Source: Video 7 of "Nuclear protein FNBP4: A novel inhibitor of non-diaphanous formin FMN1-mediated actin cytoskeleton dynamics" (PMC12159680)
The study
The authors mix purified proteins in vitro and use pyrene-actin assays and TIRF microscopy to test whether FNBP4, which binds FMN1, has any effect on actin assembly with or without FMN1.

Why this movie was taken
It is one condition in a set of nucleation assays. There are no cells. Purified rabbit muscle actin (2 µM monomers before dilution for imaging) was mixed with 400 nM ΔWW1 FNBP4, a bacterially expressed fragment of human FNBP4 (residues 249–629) lacking the WW1 domain; no FMN1 was added. Rhodamine–phalloidin labels filamentous actin, shown white on black. The mix was imaged in a flow chamber with a poly-L-lysine-coated coverslip, at room temperature. Single panel, labelled "+ ΔWW1 FNBP4"; 61 time points, one every 10 s for 10 min; printed clock in min:s, 00:00 to 10:00; each time point is repeated over several file frames. Scale bar 10 µm.

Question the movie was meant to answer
How do the number and length of actin filaments in the field behave over 10 min when this FNBP4 fragment is present without the formin?

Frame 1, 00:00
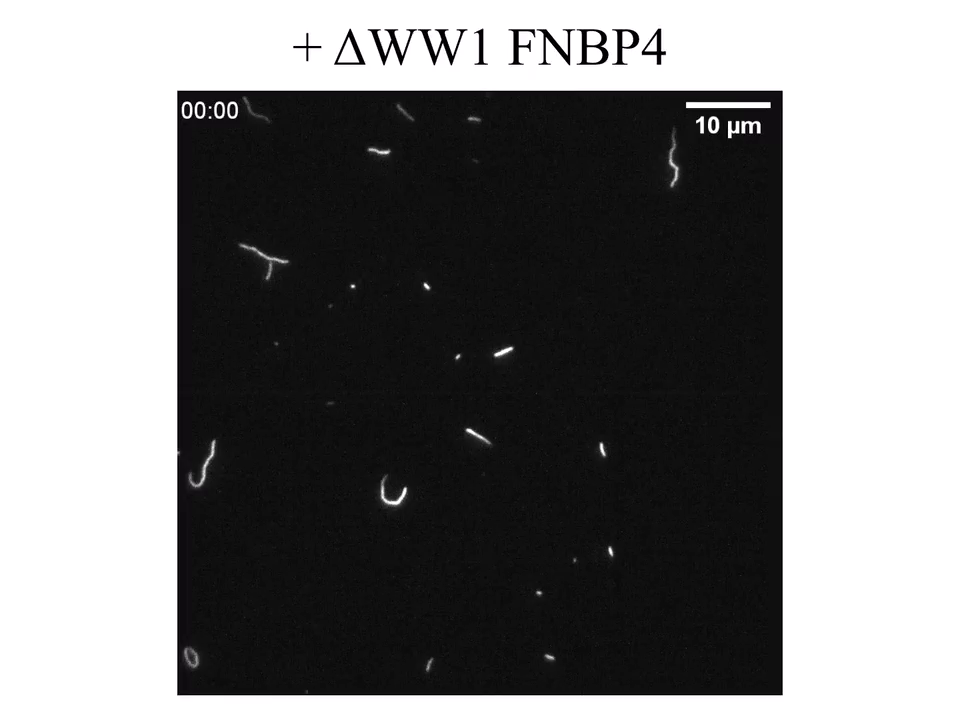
Actin monomers assemble spontaneously only slowly, because the dimers and trimers that start a filament fall apart easily. Once a nucleus survives, monomers add to its ends, faster at the barbed end. Formins such as FMN1 normally speed up nucleation and stay on the barbed end during growth. Here FMN1 is absent, so the mix asks whether the ΔWW1 FNBP4 fragment alone can create filaments, lengthen them or change their stability. Rhodamine–phalloidin reports only polymer; it also stabilizes filaments against disassembly, and poly-L-lysine holds them on the glass by charge, so neither is a neutral bystander.

At the start, actin has already polymerized, presumably in the mix before dilution and loading, but filaments are sparse: roughly two dozen objects, from sub-micrometre specks to filaments about 6–7 µm long. The curved, hooked and ring-shaped ones probably adsorbed while flexing. The Y-shaped one is more likely two filaments touching than a true branch, since no Arp2/3 complex was added. Some short rods are brighter than the long filaments, which could mean bundling or uneven illumination.

One frame cannot reveal growth. New specks that elongate would indicate nucleation; full-length filaments appearing abruptly would indicate landing from solution.

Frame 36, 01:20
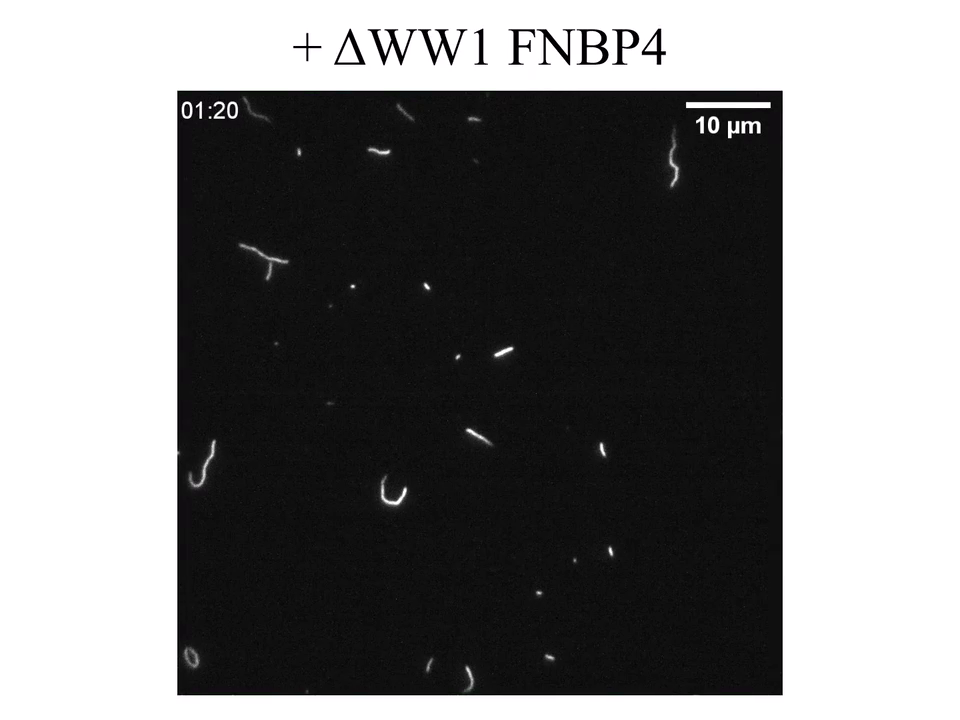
The filaments on the glass are neither growing nor shrinking measurably; the only gains come from the solution. Between 00:20 and 00:30 a curved filament about 3 µm long appears at the lower edge, already at full length, and it does not extend afterwards. Growing that much in 10 s would take roughly 110 subunits per second, about five times what a free barbed end should manage even at the undiluted 2 µM actin (about 23 per second, from an association rate of 11.6 per µM per second [PMC4375888]), so this is almost certainly a pre-formed filament being captured by poly-L-lysine. At 01:00 a speck about 1 µm long or less joins the upper field; it could be a new nucleus or a landed fragment, but it has not elongated by 01:20.

The older filaments keep their ends in place, implying net addition below about one subunit per second. Dilution probably left too little free actin for growth, with phalloidin preventing loss; blocked or adsorbed ends are also possible. So far nothing shows the fragment nucleating or elongating actin.

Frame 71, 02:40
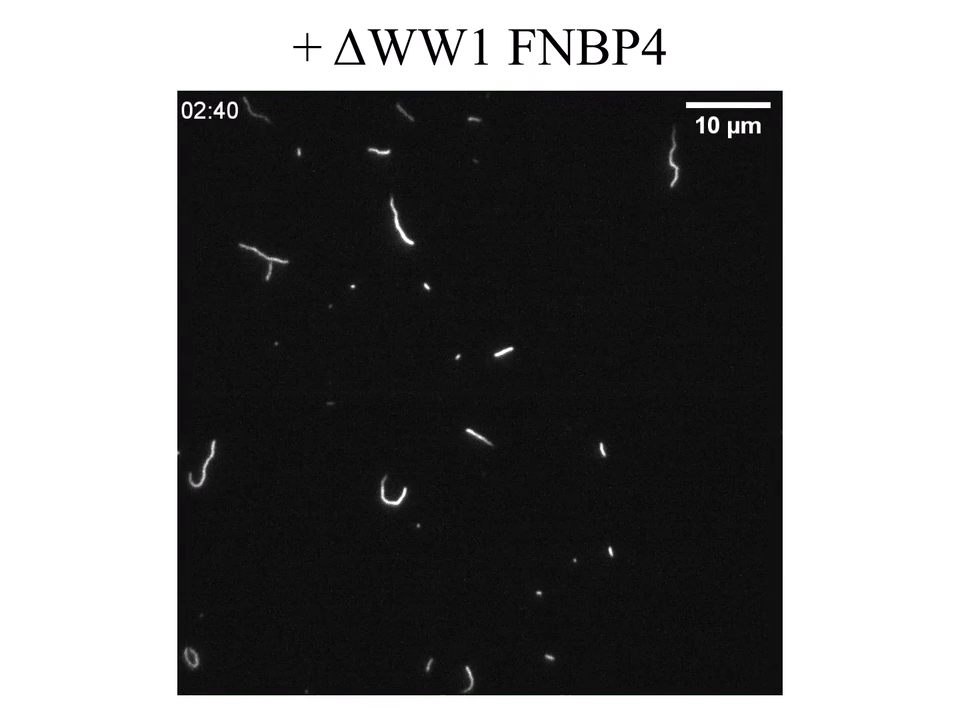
A long filament attaches to the glass in stages, which looks like growth but is too fast for polymerization. Nothing is visible at this site at 02:10. By 02:20 about 3.5 µm of filament is there, and by 02:30 about 6 µm, with its upper end fixed and the visible part lengthening from the other end; it then keeps that length to 02:40. The second step alone would need roughly 100 subunits per second, about four times what a free barbed end could manage even at the undiluted 2 µM actin. More likely, poly-L-lysine caught one stretch of a pre-formed filament and the rest then settled into the thin illuminated layer above the glass.

Two sub-micrometre specks also appear by 02:20, one near the U-shaped filament and a fainter one near the left edge above the small ring, and neither elongates by 02:40. They could be landed fragments or new nuclei. The earlier filaments, and the speck that appeared at 01:00, keep their lengths, so there is still no sign that ΔWW1 FNBP4 elongates actin, and no clear nucleation.

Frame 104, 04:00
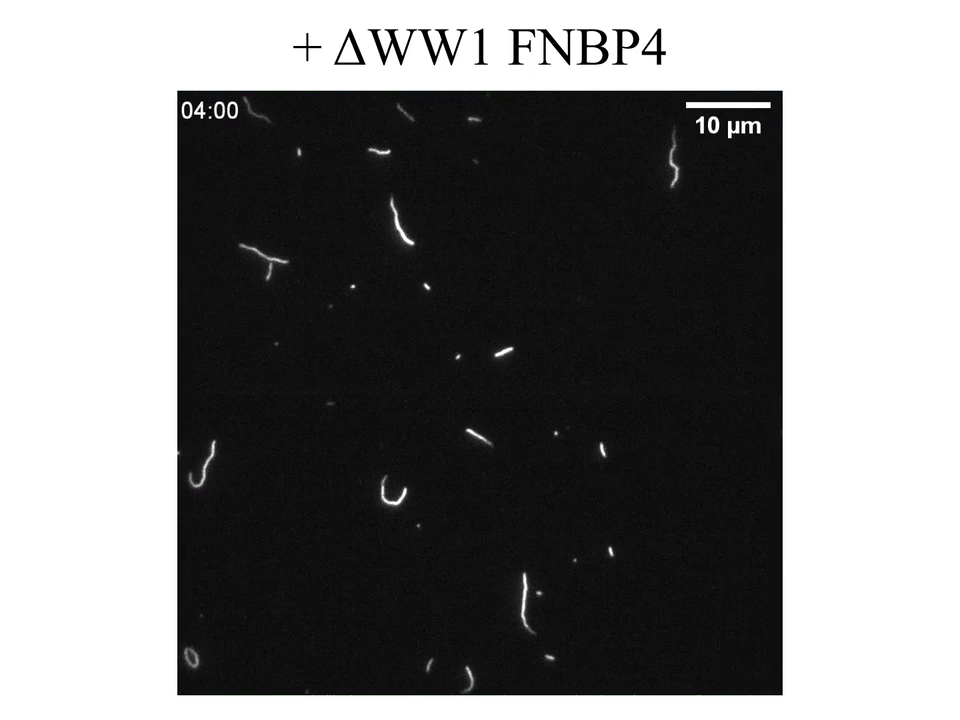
Filaments already polymerized in solution are still being captured by the glass, and this interval holds the clearest case. A filament about 7 µm long is absent at 03:00 and complete at 03:10, beside an older speck near the lower edge. Growing it there would take some 270 subunits per second, over ten times what a free barbed end manages at 2 µM actin, so poly-L-lysine must have caught it whole. It has not lengthened by 04:00; its dim, curved lower tip probably sits slightly off the glass.

The filament that attached in stages by 02:30 has also stopped lengthening, which supports settling over growth. The earlier specks remain specks, so they are behaving like landed fragments or stalled nuclei rather than growing seeds. Another speck appears at 03:50, too recently to judge.

Filament number is therefore rising mainly by capture, while individual lengths hold: still no evidence that ΔWW1 FNBP4 alone nucleates or elongates actin.

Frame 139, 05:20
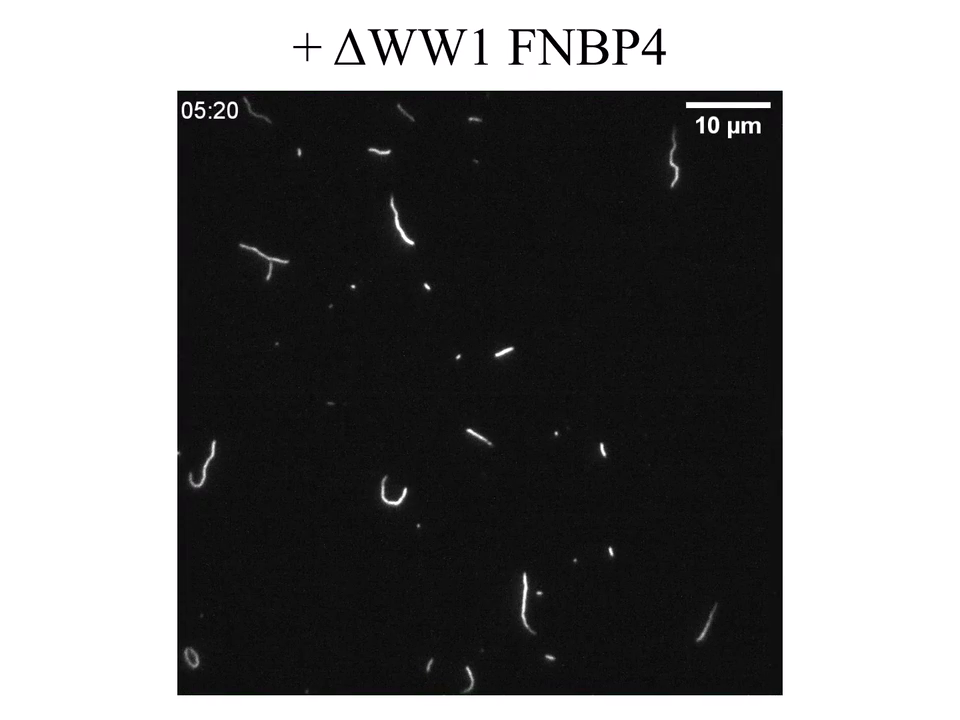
The glass captures one more pre-formed filament, and otherwise the actin is nearly static. A filament about 5 µm long, absent at 05:10, lies near the lower right corner of the field by 05:20. To have grown there it would have needed about 185 subunits per second, roughly eight times what a free barbed end manages at the undiluted 2 µM actin. Its dimness, greatest toward the upper end, suggests that it is not yet held flat against the poly-L-lysine, although weaker illumination near the edge could contribute.

A very faint speck joins near the curved filament at the lower edge at 04:40 and does not elongate by 05:20. The filament captured at 03:10 has kept its length for about two minutes, and none of the older specks, including the one new at 03:50, has elongated. Filaments present from the start now limit net addition to roughly a third of a subunit per second. None visibly shrinks, severs or detaches, as expected with phalloidin and charged glass, so this stability cannot be credited to ΔWW1 FNBP4.

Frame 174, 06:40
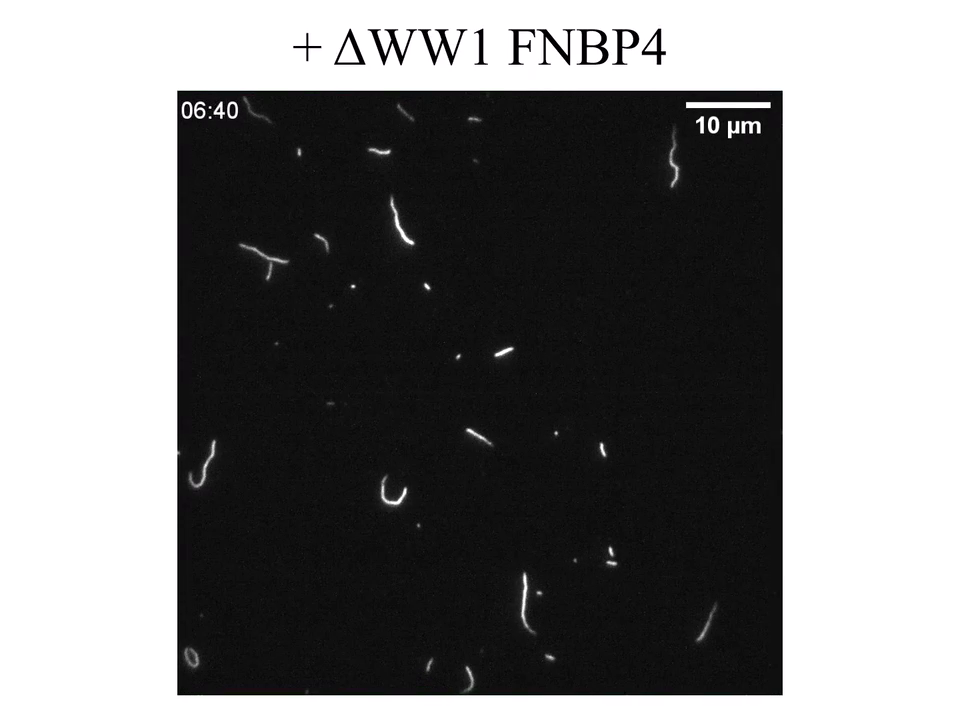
The glass captures two more pieces of actin, and neither one shows the fragment building filaments. A hooked filament about 2.5 µm long, absent at 05:50, lies between the Y-shaped pair and the long bright filament by 06:00. Growth there would take about 90 subunits per second, roughly four times what a free barbed end manages at the undiluted 2 µM actin, and the filament does not lengthen through 06:40. Capture by poly-L-lysine fits better.

Between 06:30 and 06:40 a rod about 1 µm long appears just below an older short rod. Growing it in that time would take about 40 subunits per second, still above the limit of roughly 23 for 2 µM actin though by a smaller margin, and no neighbour is growing, so this too has probably landed. The older rod keeps its length, so the new piece was not cut from it.

The filament captured by 05:20 also stays about 5 µm long. Number still creeps up while lengths hold.

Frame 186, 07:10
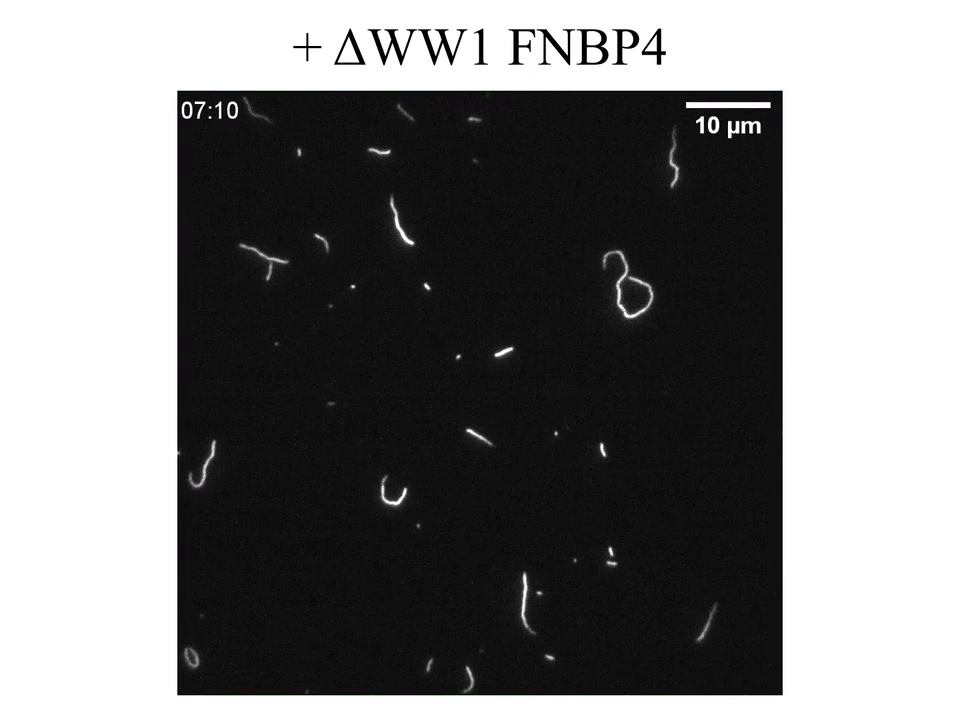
The glass captures the longest filament so far, in two steps that rule out polymerization there. Its site is empty at 06:50. By 07:00 an arch about 6 µm long is held down, and by 07:10 the arch continues into a loop that curls back to touch or nearly touch the filament, about 20 µm in all. The second step alone, roughly 14 µm in 10 s, would need some 500 subunits per second, over twenty times what a free barbed end manages at the undiluted 2 µM actin. Poly-L-lysine probably caught one stretch and pulled in the rest, as in the staged capture by 02:40; a second filament landing against the first is possible. The loop bends tighter than phalloidin-stabilized actin's persistence length (nearly 20 µm in other work), so adhesion is probably pinning the curve.

The solution evidently holds much longer filaments than the glass had sampled. The other filaments and specks keep their lengths, so ΔWW1 FNBP4 still shows no elongation activity.

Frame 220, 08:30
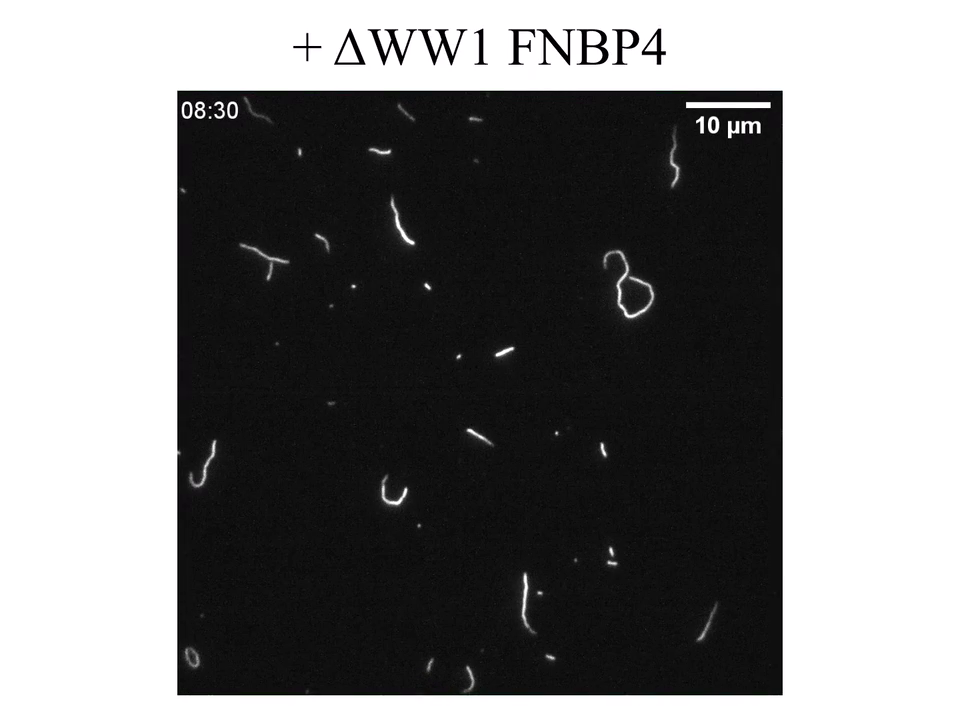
The long looped filament now sits unchanged on the glass, as expected if it was captured rather than growing. After adding some 14 µm in 10 s, it neither extends nor retracts between 07:10 and 08:30; an end adding even two subunits per second would have moved by over 0.4 µm. The loop, about 2 µm in radius, neither springs open nor breaks, which supports adhesion to poly-L-lysine holding the bend.

The one clear gain is a sub-micrometre speck at the left edge, above the Y-shaped pair, absent at 07:30 and present by 07:40. It does not elongate in the next 50 s, when a free barbed end in undiluted 2 µM actin could have added roughly 3 µm. A landed fragment is therefore likelier than a growing nucleus, though a stalled nucleus remains possible. Capture has slowed, but with such rare arrivals that may be chance. ΔWW1 FNBP4 alone still shows no sign of nucleating or elongating actin.

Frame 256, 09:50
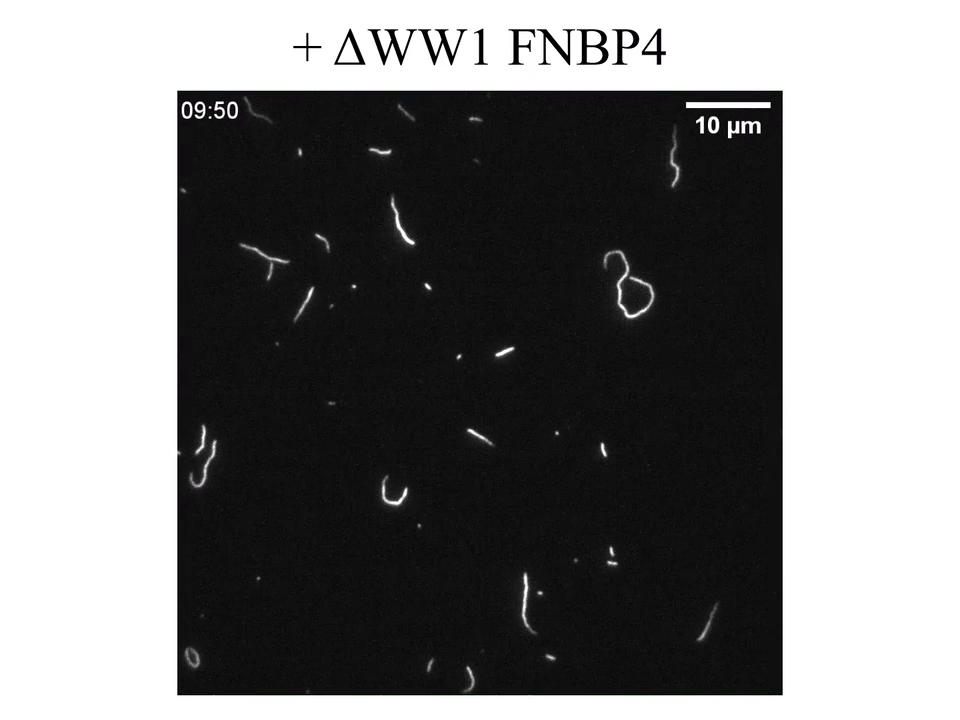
The glass captures two more pre-formed filaments, so the lull noted at 08:30 was probably chance. A kinked filament about 3.5 µm long, absent at 08:30, lies alongside the hooked filament near the left edge by 08:40. Growing there would take some 130 subunits per second, over five times what a free barbed end manages at undiluted 2 µM actin. The hooked filament keeps its length, so the newcomer did not break from it. A speck joins in the lower left at 09:00, and a straight filament about 4.5 µm long arrives below the Y-shaped pair between 09:00 and 09:10, again too fast for polymerization at some 170 subunits per second. None lengthens by 09:50.

Over nearly ten minutes the count has risen from roughly two dozen to about forty, faint specks included, mostly by landing, while individual lengths hold. The fragment alone shows no sign of elongating or nucleating actin here, though nucleation before imaging can be judged only against actin-alone and FMN1 conditions.

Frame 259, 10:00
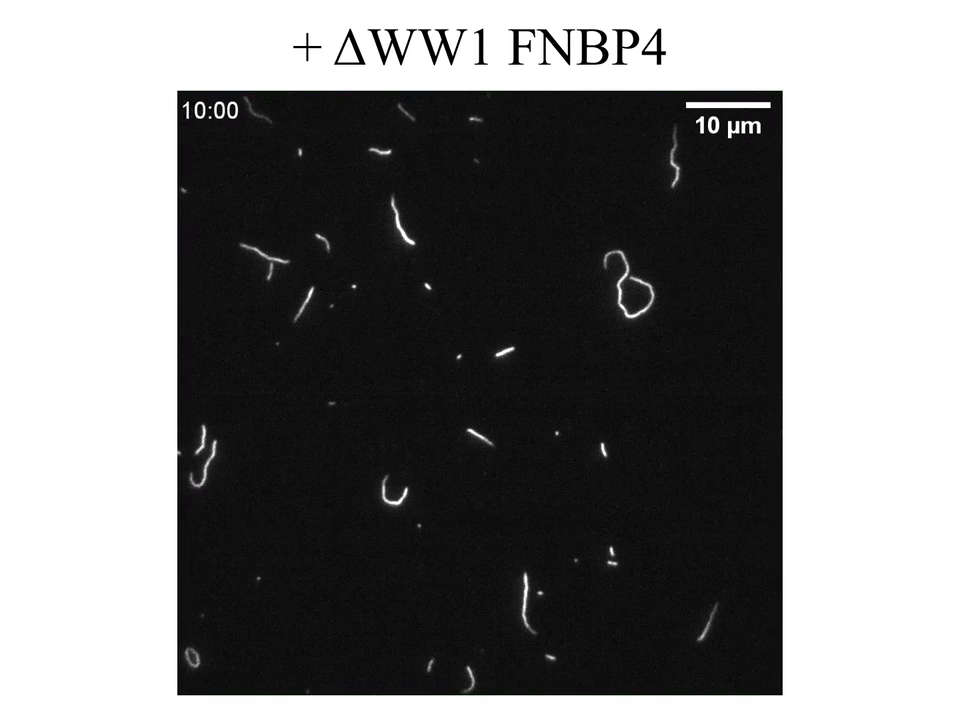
The actin does not visibly change in the last 10 s: no filament or speck arrives, lengthens, breaks or leaves, so the movie ends with the captured population at rest.

Filaments present from the start have kept their ends in place to within about 0.3 µm for ten minutes, which limits net addition to roughly 0.2 subunits per second. A free barbed end would grow that slowly only if unpolymerized actin were almost at its critical concentration (about 0.1 µM in other work, lower with phalloidin). Dilution has therefore probably left too little monomer to assemble, unless the ends are blocked or held by the glass.

This qualifies the earlier verdict: without growing filaments, the chamber is a weak test of ΔWW1 FNBP4's effect on elongation. It mainly samples what polymerized before loading, and the rising count tracks capture by poly-L-lysine. Whether the fragment altered that earlier nucleation needs the matched actin-alone and FMN1 conditions.

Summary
Actin filaments start slowly from unstable nuclei, then lengthen by adding monomers to their ends, a process formins accelerate. In this chamber the filaments do neither visibly. At 00:00 roughly two dozen objects, from specks to filaments 6–7 µm long, are already on the glass, so polymerization presumably happened before loading. Afterwards the poly-L-lysine coat captures more pre-formed actin: filaments of about 3 µm at 00:30, 6 µm in stages by 02:30, 7 µm at 03:10, 5 µm at 05:20 and 2.5 µm at 06:00. A looped filament of about 20 µm settles between 07:00 and 07:10, and filaments of about 3.5 and 4.5 µm arrive at 08:40 and 09:10. These arrive or extend within single 10 s steps, far too fast for polymerization at 2 µM actin, then stay fixed. Initial filaments keep their lengths within about 0.3 µm for ten minutes, and none visibly breaks, shrinks or leaves. Dilution probably left too little monomer for growth, while phalloidin and adhesion prevented loss.

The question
Filament number rises slowly, from roughly two dozen to about forty including faint specks, while individual lengths stay constant. The movie answers this descriptive question clearly: compare 00:00 with 10:00, and 03:00 with 03:10 or 06:50 with 07:10 for capture. Longer filaments enter the field, but they are not made longer there. Nothing shows ΔWW1 FNBP4 alone elongating actin, and no speck becomes a growing filament. Whether the fragment affected assembly before imaging needs the companion movies. The actin-alone field goes from about 14 to 46 objects, so the fragment's field ends no richer than actin alone. FMN1 (FH1-FH2) fields fill far more, to about 80 objects without the fragment and over 100 with it, and overlaps make both undercounts. This fits no marked effect of the fragment alone, but each condition is one field and starting counts differ, so replicate fields are needed.

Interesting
1. Tightly bent actin persists. A closed oval ring, about 1.2 by 2 µm, lasts from 00:00 to 10:00. If it is one filament, its bending costs at least roughly 70 kT, so adhesion or self-overlap probably holds it; moderately sure. Vary poly-L-lysine density or use tethered filaments, and compare ring frequency without the fragment.

2. Several short rods are brighter than long filaments. Bright rods also occur in the actin-alone movie, so the fragment is not required. Brightness tends to fall toward the field edges, so illumination probably contributes, but filaments at similar distances from the centre still differ by 1.5-fold or more. Small bundles, flatter lying or uneven phalloidin binding (seen along filaments in other work [PMC12305204]) could explain the rest; low confidence. Test with low-speed co-sedimentation, electron microscopy and flat-field-corrected intensity per length, with and without fragment.

3. Many later arrivals exceed the typical initial length, including the 20 µm filament. Filaments may have grown or annealed end to end in solution, or longer ones may land more slowly. Longer late arrivals also appear in the actin-alone movie, so this need not involve the fragment; low confidence, given few events. Mix two differently labelled, phalloidin-stabilized populations and look for striped filaments, and sample solution lengths at fixed times.

